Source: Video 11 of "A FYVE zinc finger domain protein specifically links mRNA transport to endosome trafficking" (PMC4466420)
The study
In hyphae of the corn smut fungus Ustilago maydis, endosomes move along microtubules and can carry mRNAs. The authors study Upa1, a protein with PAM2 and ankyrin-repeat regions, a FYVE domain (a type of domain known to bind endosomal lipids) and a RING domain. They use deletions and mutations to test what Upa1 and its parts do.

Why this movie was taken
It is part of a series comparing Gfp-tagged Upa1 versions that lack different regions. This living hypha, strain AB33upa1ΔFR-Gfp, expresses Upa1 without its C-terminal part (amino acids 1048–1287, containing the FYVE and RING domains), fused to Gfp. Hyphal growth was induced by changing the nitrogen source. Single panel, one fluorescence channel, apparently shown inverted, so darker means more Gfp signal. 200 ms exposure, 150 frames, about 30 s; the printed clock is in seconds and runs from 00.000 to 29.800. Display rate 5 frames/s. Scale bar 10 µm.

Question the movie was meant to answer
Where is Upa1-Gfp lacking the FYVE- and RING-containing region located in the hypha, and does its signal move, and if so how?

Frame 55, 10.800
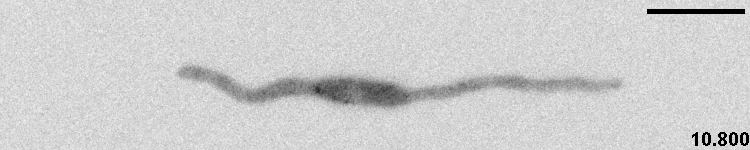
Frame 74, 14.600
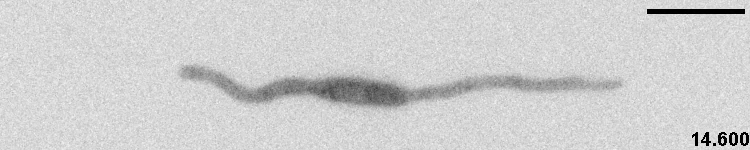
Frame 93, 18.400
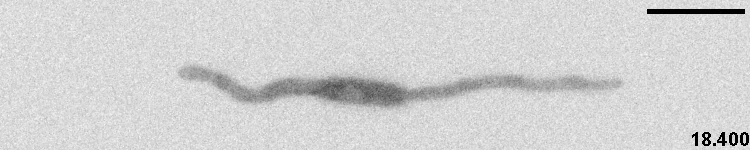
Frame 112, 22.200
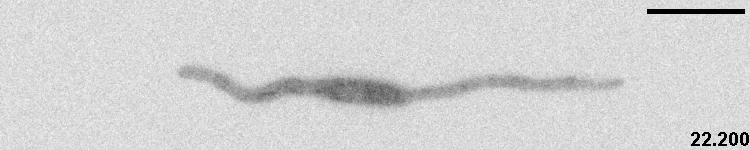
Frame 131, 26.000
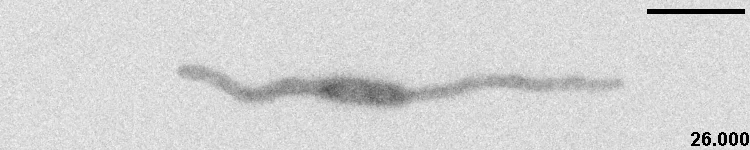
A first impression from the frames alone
Some faint label still moves in steps along the cell axis without the FYVE/RING region. Seen: against a diffuse pool, weak puncta move 1-3 µm along the extensions. One runs outward at about 1.3 µm/s, and others go inward at about 0.5-1.3 µm/s with pauses. Established: the FYVE domain is the expected endosomal lipid anchor, and intact endosomes run longer and faster. Inference: the kept PAM2/ankyrin part may let a little Upa1 be carried indirectly, for example through Rrm4, so the deletion may leave weak second-hand attachment. Aggregates or autofluorescent granules carried by motors remain possible.

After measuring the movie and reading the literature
Upa1 without its membrane anchor still moves slightly
In the one cell filmed, a fungal transport protein that has lost the part expected to fix it to moving endosomes is almost evenly spread, yet at least three faint dots make short directed trips of about 1 to 1.4 micrometres; what carries them was not tested.

Upa1 is thought to sit on endosomes through its FYVE domain and to hold the RNA-binding protein Rrm4 through two PAM2L motifs. The source paper says that removing the FYVE/RING end abolishes movement and leaves an even distribution. No experiment in hand can identify a carrier: there is no second colour, no PAM2L-mutated ΔFR, no ΔFR in rrm4Δ, no benomyl on ΔFR and no untagged strain.

What is seen is narrower and solid. Nearly all signal is diffuse, but in this one cell three of four candidate dots in the extensions beat shuffled data in two different searches. One goes outward 1.4 µm (frames 45-54), one inward 1.0 µm (125-134), both in the longer extension; one goes inward 1.0 µm in the shorter (137-146). Speeds are about 0.8-1.3 µm/s. Averaged along their paths they form compact spots, while reversed paths do not; drift was at most 0.55 px. The fourth run (113-122) is marginal. The brightest spot stays mostly in the cell body.

The movements resemble, much more dimly, the 'corralled' Rrm4 seen in upa1Δ, which covers under 5 µm. Corralled Rrm4 needs microtubules and does not match endosome markers, but a processive fraction does. Microtubule loss stops full-length Upa1 (0 of 67 overlapping windows in one movie moved 1 µm), though ΔFR itself was not treated.

I first took the short slow runs as evidence against endosomes. A new test went against that: fast endosomal signal from Video 10, dimmed to the contrast of these dots, gave on average 3 fast and 27 slow detections, against 3 and 38 in the real longer extension. Dots below about 0.15 contrast are mostly missed. Thus missing long runs may be poor visibility.

The retained PAM2L motifs, rather than the PAM2/ankyrin part named by the first reader, are the known Rrm4 link. Carriage by Rrm4 is therefore my leading inference, about even odds, with another endosomal attachment or aggregates open.

Figure 4I plots this very cell, with faint diagonals and an arrowed body spot, uncommented. The nearest result is the source's own residual Rrm4 motion in upa1Δ; later papers that I opened describe redundant Rrm4 attachment. What remains new is small: a visible exception to 'abolished' for FYVE-less Upa1, in one cell. It does not weaken the main conclusion that the FYVE region is needed for normal localisation. The deciding test is ΔFR with both PAM2L motifs mutated, or in rrm4Δ, alongside Rrm4 and Rab5a colours.

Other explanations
1. FYVE- and Rrm4-independent weak attachment to endosomes. For: dimmed endosomal signal from Video 10 looks the same to the detector; speeds near 1-1.5 µm/s are not far from about 2 µm/s reported for endosomes (Fig 4B). Against: no known second membrane site in the retained region; not tested. About 22%.
2. ΔFR aggregates or autofluorescent granules moved by motors. For: no untagged strain shown; the brightest spot is largely confined to the cell body. Against: blot shows one clear ΔFR band, which does not exclude small aggregates. About 23%.
3. Noise, drift or compression: under 5% for the three runs (shuffles, sign flips, off-cell bands, drift); not excluded for frames 113-122.
4. Flow or organelle exclusion: would give broad bands, not compact spots. Unlikely.

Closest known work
PMC4466420 (opened; source, nearest): Rrm4-Gfp in upa1Δ keeps corralled and residual endosomal motion, so further adaptors are inferred. Same type of residual motion; there the label is Rrm4, here truncated Upa1.
PMC9249222 (opened, passages; 2022): Rrm4 MLLE3 binds Upa1 PAM2L1/2; with both PAM2L mutated, Rrm4 stains microtubule-dependent filaments. Supports the link; FYVE-less Upa1 was not found in the passages read.
PMC12852828 (opened, passages; review): without Upa1, Rrm4 still associates with endosomes less efficiently; Vps8 is not the missing adaptor. Nothing on FYVE-less Upa1 in the passages read.
Left as new: only that FYVE-less Upa1 itself shows a few short directed runs. PMC10688622 and PMC5415202 came up in searches but were not opened; Jankowski 2019 and Devan 2024 were not found and not read.

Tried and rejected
My earlier argument that slow, short runs separate these dots from endosomes was withdrawn after the dimming test. The fourth run (113-122) is marginal and not counted. A fast streak near frames 36-39 (x 482-512) and a possible track at x 485-505, frames 137-150 did not pass the null. The first single-shuffle speed scan suggested signal near 2 µm/s leftward (6.6 versus 4.8); with 100 shuffles per region nothing above about 1.5 µm/s passed. The first centreline was poor at the left tip and was retraced. Simple threshold counting was too weak (0.0009 of pixels). By eye, only some dots are convincing in enlarged frames. Linking left-hand runs into one particle was not possible.

